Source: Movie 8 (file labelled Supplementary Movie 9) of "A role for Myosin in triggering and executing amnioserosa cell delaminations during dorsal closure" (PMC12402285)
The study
The authors film the amnioserosa, an extra-embryonic epithelium of living Drosophila embryos, during dorsal closure. They alter non-muscle Myosin activity in it and study how individual cells leave the tissue (delaminate).

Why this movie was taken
To view Rho activity when Myosin activity is changed across the amnioserosa. The embryo expresses MbsN300, an active Myosin phosphatase subunit that lowers Myosin phosphorylation, under AS-GAL4. Red: ECad:mTomato, E-cadherin marking cell outlines. Green: aniRBD:GFP, a sensor of active Rho1. Single merged panel; each frame is a maximum projection of the 3 most apical planes, 1 µm apart, every 30 s; printed clock 0 to 17 min. Scale bar 10 µm.

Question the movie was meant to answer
Where in the cells is the Rho sensor found, and do its distribution and the cell shapes change over time?

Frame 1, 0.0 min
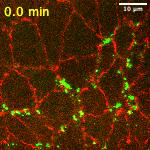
The amnioserosa is a thin sheet of large, flat cells covering the dorsal gap of the embryo, joined by E-cadherin junctions. Normally, its cells pulse and shrink apically, helping draw the flanking epidermis closed, and a few delaminate. Active Rho1 drives this contraction by promoting actin assembly through formins and activating Rho kinase, which phosphorylates Myosin light chain and restrains Myosin phosphatase. Here the phosphatase subunit MbsN300 is probably expressed, pushing the balance toward less active Myosin downstream of Rho. The experiment asks whether Rho1 activity keeps its pattern, and whether cells still change shape, when its main contractile output is weakened; Myosin can also feed back on Rho signalling.

At the start the sheet is continuous, with cells mostly 10–15 µm across and one narrower cell among them. E-cadherin traces mostly smooth, gently curved borders of uneven intensity. The Rho sensor is strikingly patchy: it gathers in clusters up to about 5 µm long along a few borders and near vertices, while most borders and nearly all central apical surfaces carry little. Active Rho1 therefore appears concentrated in local junctional domains, without an obvious medial contractile focus. One frame cannot show whether these patches are brief pulses or stable assemblies, or whether any cell is contracting.

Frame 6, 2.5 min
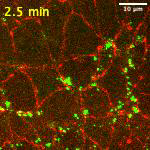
Active Rho1 stays in long-lived junctional domains that remodel in place, rather than firing in brief medial pulses. The large sensor clusters, including the one capping the narrow cell, persist in every frame at the same borders, and the area of bright sensor grows by about a quarter. In other work, amnioserosa medial Myosin pulses recur every 1.5–6 min (PMC4656187), so this interval is too short to rule out slower cycling.

The domains rearrange in different ways. The row along one lower border keeps most of its length, about 6 µm, while the elongated central cluster rounds up. Meanwhile, a clump along the crowded side of the sheet breaks into a string of puncta. This could reflect local coalescence and dispersal of Rho-rich cortex, though some puncta might be sensor aggregates.

Two neighbouring cells begin to lose apical area. The narrow cell shrinks by about a fifth, from roughly 63 to 51 µm², and the cell between it and the central Rho domain by about 15%, while the larger cells beside them keep theirs. Constriction is therefore local and under way although Myosin output is probably weakened; their own contraction or squeezing by neighbours could cause it.

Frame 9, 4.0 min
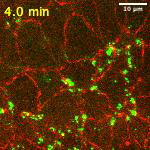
The narrow cell is now visibly constricting, falling from about 51 to 37 µm², as its Rho-rich cap moves roughly 1.5 µm closer to its opposite tip and sensor puncta line its sides. The cell between it and the central Rho domain shrinks only slightly, and the larger neighbours hold their areas. Such selective loss fits an early step of delamination better than contraction of the whole sheet, though the cell might still re-expand. Rho activity and shape change therefore coincide here, without showing which drives the other.

Active Rho1 elsewhere keeps the same junctional addresses while its domains repeatedly reshape, so sites appear stable even though their contents are mobile. The row along the lower border joins the neighbouring vertex punctum within about 30 s and now spans roughly 8 µm, while the central cluster stretches out again along its junction, so its rounding was a reversible fluctuation. Near the crowded side, a scattered group condenses into a compact spot. Local exchange, clustering or cortical flow could all produce this.

The E-cadherin border between two cells below the central cluster fades without those cells visibly shrinking; it may have dipped below the imaged planes rather than disassembled.

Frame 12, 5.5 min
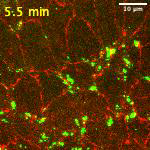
The narrow cell closes rapidly: its apical area roughly halves, from about 37 to 18 µm², as its two long E-cadherin borders draw from about 3.6 to 2.5 µm apart. Its Rho-rich cap enlarges at the same time, merges with nearby puncta and extends into the shrinking outline. More local Rho signal therefore accompanies constriction here, as expected if Rho drives it, although crowding of existing sensor into less membrane could look similar. The cell between it and the central domain also falls from about 130 to 115 µm², while the larger cell above keeps its area.

Active Rho1 elsewhere keeps its junctional addresses while domains split and fuse. The row along the lower border gathers toward its two ends and is parted by about 5.0 min, leaving two compact clusters, so its earlier joining was reversible; the central domain spreads along its junction. Opposite changes at neighbouring borders argue against a sheet-wide wave of Rho activity.

Features on opposite sides of the sheet move about 1.4 µm toward each other, converging on the region of the two shrinking cells. Those cells may be drawing neighbours inward, but pulling or compression from outside the view could also do this.

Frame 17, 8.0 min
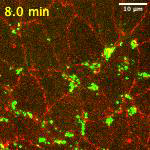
The narrow cell's apical surface collapses to a slit: its two long borders come within about 2 µm, and its area can no longer be separated from them by about 7 min. The cell beside it follows, its traceable area falling from about 115 to 55 µm² as the central Rho domain moves about 1.5 µm closer to the cluster on its far side. The larger neighbours remain in place without comparable loss, so constriction is confined to this pair. This is what early delamination would look like from the apical side, but these shallow planes cannot show a cell dropping out below.

Active Rho1 increases further across the view, with bright sensor covering about a quarter more area. Paired puncta fuse into a continuous line along one junction, a loose group condenses, and the central domain broadens. Of the two clusters left by the split row, one dwindles to small puncta by about 7.5 min and the other draws out into a string that reaches the next vertex by 8 min. Local activation, clustering or cortical flow could all contribute.

The E-cadherin border that faded below the central domain is clear again by 8 min, so it had probably slipped out of the imaged planes.

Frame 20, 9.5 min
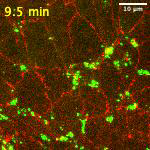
The narrow cell's two long E-cadherin borders become one: where a slit remained at 8 min, a single line joins the Rho-rich cap to the neighbouring row by 9.5 min. The cell has lost its resolvable apical surface, and its former neighbours now appear to meet along this seam, probably after delamination. The domain beside it gathers into one row on the seam. The adjacent cell continues to shrink more slowly, to about 47 µm², less than a third of its starting area; its side away from the central domain is faint, so this value is approximate.

Active Rho1 elsewhere is reorganised within the same domains, with opposite outcomes on different borders. The string that had reached the next vertex breaks into separate puncta, leaving a compact cluster at its far end, so this extension was as reversible as the earlier ones. Two neighbouring bars draw together until they nearly touch, and a loose group resolves into a compact spot and scattered puncta.

The cell beside the string keeps its width of about 12 µm while it is carried toward the shrinking pair. Its border with the broad territory becomes wavier, plausibly low line tension or slack from this passive movement. A curved border of the round lower cell also becomes visible again.

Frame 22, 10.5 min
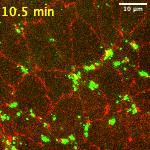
The seam where the narrow cell closed strengthens into a single bright E-cadherin line, and the Rho-rich row on it extends toward the cap at its far end. This looks like neighbours sealing a shared junction over a cell that has lost its apex. Active Rho1 persists there after closure, so it may support the new contact as well as constriction. The adjacent small cell holds at roughly 45 µm², pausing rather than closing.

Slack E-cadherin junctions nearby are being pulled or allowed to straighten, showing that the sheet still transmits tension. The bowed border between two cells above the central Rho domain flattens and is nearly straight by 10.5 min, and the border running sideways from that domain also loses its kinks. Neither carries a large Rho domain along most of its length, so pulling from vertices or neighbouring cells is likely, although fading at the upper vertex means a focal shift could contribute.

Other Rho domains keep their junctional bias. One bar divides into two linked clusters, while scattered puncta gather into a short row; a string nearer the crowded side briefly connects at 10.0 min, then separates. These mixed outcomes favour local clustering or flow. Total bright sensor has stopped rising.

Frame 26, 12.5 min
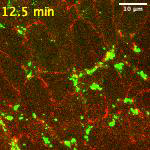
Active Rho1 spreads along the seam left by the closed narrow cell: the bar there lengthens and thins until it nearly bridges the central domain and the cap. E-cadherin lies along the cap side of the same line, so the neighbours appear to hold a continuous contact under sustained Rho activity. The narrow cell does not reopen. The adjacent small cell stays enclosed by Rho-rich clusters, but its outline becomes too broken to follow reliably, so further constriction can be neither shown nor excluded.

Other domains compact and spread at the same time. Toward the crowded side, a bar loses its linking tail and draws into a single broad clump by about 11.5 min, while loose puncta on a nearby border gather into a short, compact bar by 12.5 min. The domain at the opposite end of the sideways border splits into two groups. Cortical flow and local clustering explain these opposite outcomes more easily than a shared rise in Rho activation, and the total area of bright sensor does not increase.

Opposite sides of the sheet move another 0.8 µm together. E-cadherin fades along borders above and below the central domain after 11.5 min while a more distant border brightens, so tilt or a focus shift is likelier than junction disassembly.

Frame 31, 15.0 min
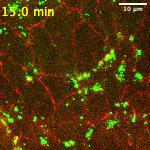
Active Rho1 parts along the seam left by the narrow cell. The bar that had nearly bridged the two large clusters stays extended until about 13.5 min, then pulls back toward the central domain, reopening a gap crossed only by faint puncta. E-cadherin also thins across the gap, yet no cell outline reappears there, so closure persists while the Rho-rich cortex retracts. The retraction could follow flow toward the seam's ends or local loss of Rho activity.

Elsewhere, the clump that had earlier compacted spreads along one axis from roughly 3 to 6.5 µm, while a nearby bar divides into two groups. Compaction of a domain therefore does not by itself commit a site to contraction.

The E-cadherin border running obliquely below the far end of the sideways border becomes a long, nearly continuous line by 15.0 min. The border above the central domain returns by 14.0 min, then weakens again, supporting the earlier reading of tilt or focus shift rather than junction disassembly.

Most of the view drifts together by about 0.7 µm, while its two sides come about 0.6 µm closer, continuing the slow convergence seen before. No medial Rho pulse appears in the larger cells.

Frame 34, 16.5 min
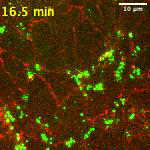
Active Rho1 keeps moving within its established domains, with no new round of strong constriction in the larger cells. Beside the small cell, the compact cluster below the central domain nearly joins its smaller neighbour into one bar at 16.0 min, but a gap reopens by 16.5 min. Meanwhile, a nearby lumpy domain draws into a more continuous rod, and compact clusters near the crowded side break into smaller groups. Local clustering and flow still explain these opposite outcomes better than a shared rise in activation, and no medial pulse appears in the larger cells. The gap in the seam over the closed narrow cell remains, without that cell reappearing.

The whole view shifts by about 1 µm, while its two sides come another 0.9 µm closer. The perpendicular spacing barely changes, so convergence continues along one axis rather than reversing. This could reflect traction from the sheet or pushing and tilt from outside the view.

The oblique E-cadherin border straightens, then becomes slightly wavy by 16.5 min, and a faint border becomes clearer at its lower end, probably by entering the imaged planes. No further cell is clearly lost.

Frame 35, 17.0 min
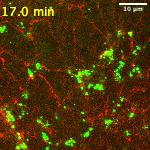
Active Rho1 ends the movie around the same persistent sites, still changing texture. Over these 30 s, the rod near the crowded side loosens into two groups joined by a thin waist, so its recent consolidation did not last. A short bar along the lower border instead gathers into a compact cluster with one small punctum attached. The large clusters around the central domain hardly change.

The oblique E-cadherin border now forms a smoother arc, and the sideways border and another in the upper sheet become easier to follow. With the larger cell outlines barely altered, small focus changes are likelier than new junction assembly.

Across 17 min, bright sensor more than doubles in area, mostly in the first 10 min, while its domains reshape reversibly. In that period the narrow cell loses its resolvable apex and closes to a seam, and the cell beside it loses about two-thirds of its area before its outline breaks up; larger neighbours change little. Cells can therefore still constrict where Myosin output is probably lowered. In other MbsN300 embryos, amnioserosa cells contracted at near-normal rates for most of closure, which the authors suggest may reflect enough remaining Myosin activity or compensation (PMC3997421). The cause here, and any sensor aggregation, remain unsettled.

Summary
Amnioserosa cells shrink apically when active Rho1 drives actin assembly and Rho kinase raises Myosin phosphorylation; MbsN300 should counteract the Myosin step. The paper's file order now supports that genotype. At 0.0 min the cells form a continuous sheet, with active Rho1 in a few patches near junctions.

The main event is selective constriction of two neighbouring cells. The narrow cell falls from about 63 µm² to 37 µm² at 4.0 min and 18 µm² at 5.5 min, and its two long E-cadherin borders merge into one seam between 8.0 and 9.5 min. The cell beside it falls from about 160 to 47 µm² by 9.5 min, and its outline then breaks up. Larger neighbours keep their areas. This fits delamination of the narrow cell, although the shallow stack cannot show it leaving the sheet.

Bright sensor grows from about 59 to 131 µm² by 9.5 min, then nearly levels off. Its domains keep splitting, fusing and spreading around persistent sites. Opposite sides of the view converge along one axis in every interval.

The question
The Rho sensor sits mainly in patches along E-cadherin borders and near vertices, clearest at 0.0 min; most central apical surfaces carry little. Its distribution changes: patches enlarge until about 9.5 min, gather around the two shrinking cells, and line the seam by 12.5 min before parting by 15.0 min. In the last frames several patches lack a visible border, so calling them junctional relies partly on earlier positions.

Cell shapes change too, mainly in the shrinking pair. In the paper's apparent control movie, the sensor is sparser and gathers on a cell as it shrinks to a point; in the apparent ctMLCK movie, patches also occur in cell centres and turn over faster. With one embryo each and different display settings, these contrasts cannot be assigned to Myosin activity alone.

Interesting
1. A cell closes although Myosin activity should be lowered. Enough Myosin may remain, as suggested for MbsN300 amnioserosa cells that contract at near-normal rates (PMC3997421), or neighbours may compress it. Constriction can also start without changes in actomyosin, through microtubule disassembly in the pupal notum (PMC9233712). I am confident of the closure, moderately of delamination, and unsure of the cause. Deeper stacks, laser cuts and local Rho inhibition would test these.

2. Bright sensor more than doubles, both around the shrinking pair and elsewhere, while E-cadherin dims modestly. Rho signalling might rise across the sheet, but sensor aggregation, mTomato bleaching or focus change could contribute. I am confident of the trend only. A Rho-binding-dead sensor, FRAP and controls imaged identically would separate these.

3. Rho domains split and rejoin at persistent sites. Anchored regulators could hold the sites while cortical flow moves the contents. I am fairly sure of the behaviour, unsure of the mechanism. Imaging RhoGEFs with F-actin and Myosin at shorter intervals would test it.

